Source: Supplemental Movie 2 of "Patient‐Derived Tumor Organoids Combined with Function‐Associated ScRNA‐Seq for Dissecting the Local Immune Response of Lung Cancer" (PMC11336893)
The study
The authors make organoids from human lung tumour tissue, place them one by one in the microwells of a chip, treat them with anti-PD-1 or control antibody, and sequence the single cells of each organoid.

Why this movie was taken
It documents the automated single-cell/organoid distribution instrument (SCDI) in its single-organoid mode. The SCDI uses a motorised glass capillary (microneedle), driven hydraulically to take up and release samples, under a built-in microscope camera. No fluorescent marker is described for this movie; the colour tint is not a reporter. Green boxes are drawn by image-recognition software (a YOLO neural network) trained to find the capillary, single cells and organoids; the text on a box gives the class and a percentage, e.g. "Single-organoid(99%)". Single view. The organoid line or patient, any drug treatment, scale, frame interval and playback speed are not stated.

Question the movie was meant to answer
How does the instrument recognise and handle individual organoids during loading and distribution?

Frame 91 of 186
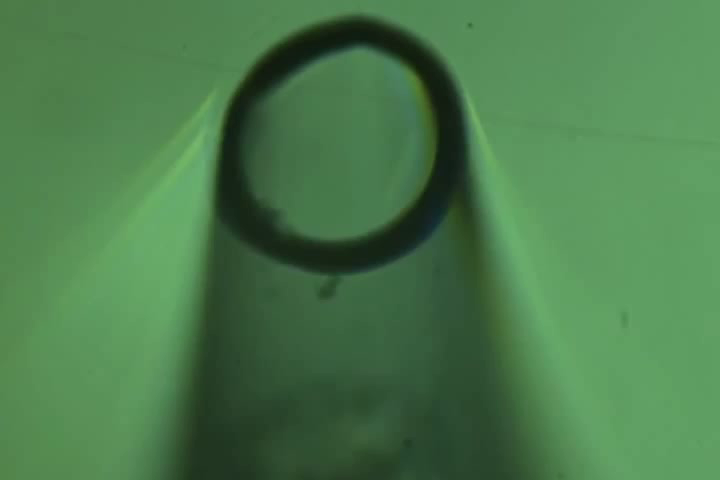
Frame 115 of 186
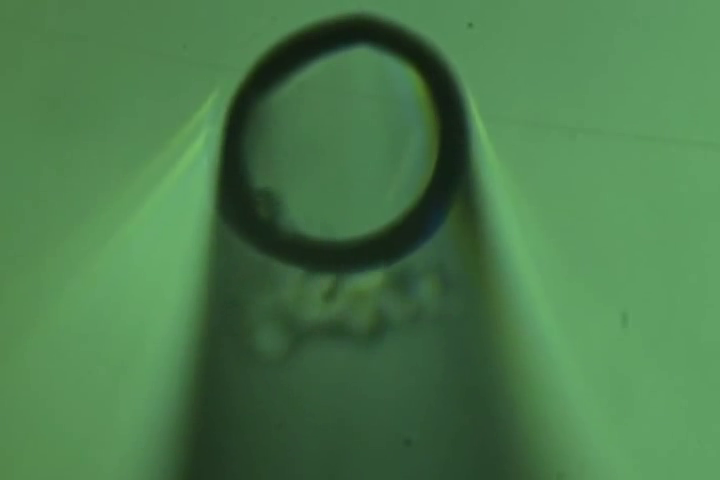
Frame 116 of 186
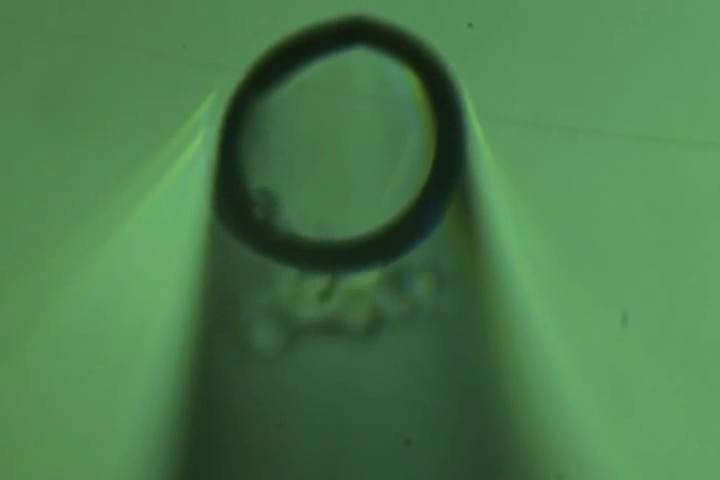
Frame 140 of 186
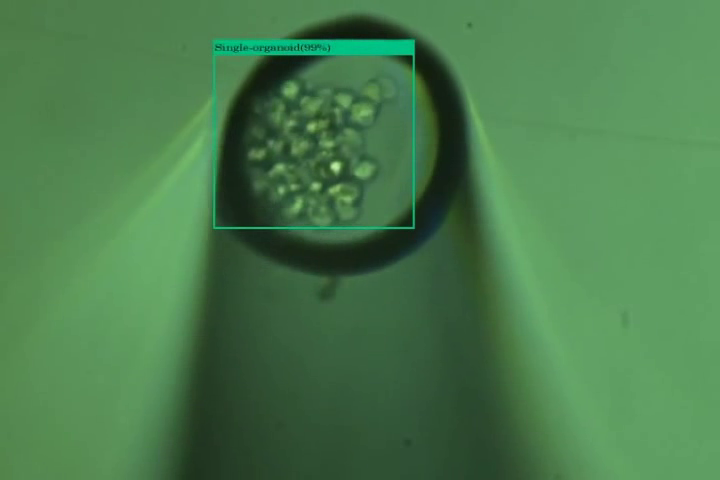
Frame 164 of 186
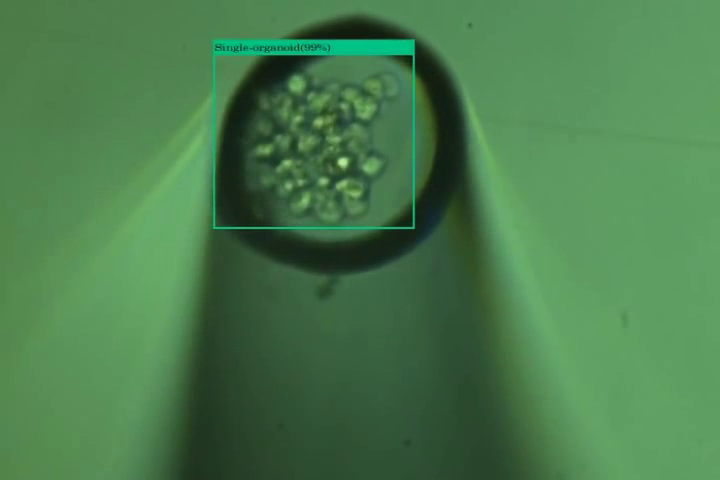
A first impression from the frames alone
Debris attached to the glass mouth disappears during delivery, possibly carried into the destination. Seen: a dark smudge attached inside the mouth persists through uptake and delivery (frames 1-127) and becomes fluffier at about frames 106-127. At frame 133, when the organoid fills the mouth, I can no longer find it. Granular material appears near the lower rim at frames 170-186. Outside the rim there are two smudges up to frame 90, but only one after the cut at frame 91. Inference: the glass may collect cell debris, matrix or lysed cells and release some with the organoid. That material could add foreign RNA or dead-cell signal to a single-organoid sample. The organoid may instead simply hide the inner smudge.

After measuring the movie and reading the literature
Debris on glass tip is hidden, not lost
In the one filmed transfer, a clump of debris inside the glass tip seems to vanish as a tumour organoid is released, but its lower part comes back into view in the same place before the movie ends; a speck on the outside of the tip is missing after pick-up, but it was lost in a stretch that was not filmed.

The question is whether debris on the glass that carries a tumour organoid leaves with it. Three deciding tests cannot be run: the movie stops before the glass withdraws, no blank transfer is shown, and bright field cannot identify the material. It is one transfer with one tip.

The movie is two clips joined at frame 91: uptake from a crowded dish, then release at a clean site. A dark clump sits inside the lower-left mouth. It shifts when uptake begins and stays on the rim while the organoid is drawn in. During release its upper edge rises by more than 20 px in a nearly still mouth. It looks like a soft flap moving with the flow, which would explain why it seems to grow fluffier; that is an inference.

The clump does vanish from view at frame 130, in the same update that brings the organoid into the mouth. But granules like its lower part come back. A template from frame 129 scores 0.05 at frame 130 and 0.83-0.90 in 4 of 4 updates from frame 173, at most 3 px from the old place; with the rim subtracted it is 0.83-0.88. So the 'granular material at frames 170-186' is most likely the original clump, uncovered. Two results limit this. Chance matches elsewhere in the mouth reach 0.77. And the upper half never recovers (0.33-0.35 in 4 of 4 updates), so a fragment may have left or may still be covered.

The outside speck is separate. Both specks kept station with the glass while nearby loose cells moved at uptake. The left one is absent from the first frame of the release clip; the right one is unchanged. It was lost in unfilmed time, or the tip was turned or cleaned. Nothing places it in the destination.

In Movie S1 a mark on the rim persists in 5 of 5 wells, though it may be glass shape. Movie S3 cannot test this.

The paper's passages, Figs 1-3 and S1-S3 do not report tip debris. Its human-mouse test found more than 99% of 192 wells clean, for single cells; organoid carry-over is untested. Debris and RNA on pulled glass are known: PMC2994858 passes tips through the air-fluid surface and silanizes the glass for this reason.

Verdict: the disappearance is seen but is most likely hiding by the organoid; release into the destination is not supported, and partial release is not excluded. A blank transfer after an organoid transfer would be a sensible control.

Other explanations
1) Part of the clump (upper half) released or carried on the organoid: about 12%. For: upper template 0.33-0.35 in 4 of 4 late updates. Against: organoid cells border that area, a poor test; it stays about as dark.
2) Whole clump released and other granular material, perhaps the organoid's own edge, now lies there: about 6%. For: nothing visible at 130-133; chance matches up to 0.77. Against: same shape and place within 3 px in 4 of 4 updates.
3) Codec ghost (stale picture blocks): about 2%. Against: absent at 130-140, sharpening from 158.
These do not overlap the main reading except that 1 agrees the lower part stayed. Separately, fixed glass burr rather than debris: unlikely for the inner material, as its edge moves more than 20 px in a still mouth, though Movie S1 tips do have fixed marks.
Outer left speck: shed in the unfilmed interval about 65%; tip turned, refocused, cleaned or a different transfer about 35%. Nothing shows where it went.

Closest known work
PMC2994858 (opened), the nearest: single pituitary cells harvested with glass pipettes; tips passed several times through the air-fluid interface 'to remove potential debris adhering to the glass', and silanizing the glass prevented foreign RNA attaching and false positives. Same: debris and RNA on pulled glass as a contamination route. Differs: single cells and qPCR, not organoids. What is left as new: only a film of one clump on an organoid-transfer tip, with no evidence of release.
PMC6187980 (opened): off-target mRNA in Patch-seq, attributed to the pipette passing neighbouring cells.
PMC12140366 (opened): same chip, 190 of 192 human and 189 of 192 mouse cells clean; single cells.
PMC2958835 (opened, keyword passages only): robotic glass-pipette cell placement; no debris passage found.
PMC7763177 (listed in search, not opened): ambient RNA background.

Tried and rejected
Mean darkness of the clump window (0.55-0.68 throughout) cannot tell clump from organoid shadow. First whole-clump matching hit its search border in many frames; repeated with sub-templates, every distinct update and rim subtraction. Right-hand rim control is void after frame 134 because the drawn green box crosses it. Upper-half matching: negative, reported as such. The reverse upper template (frame 186) scores 0.21-0.48 before the organoid arrives, so the final upper texture is not the earlier one. Right-speck matching in the delivery clip (about 0.65) is weakened by the organoid behind it in the reference frame; contrast was used. Outer specks loose in the dish: rejected by tracking.

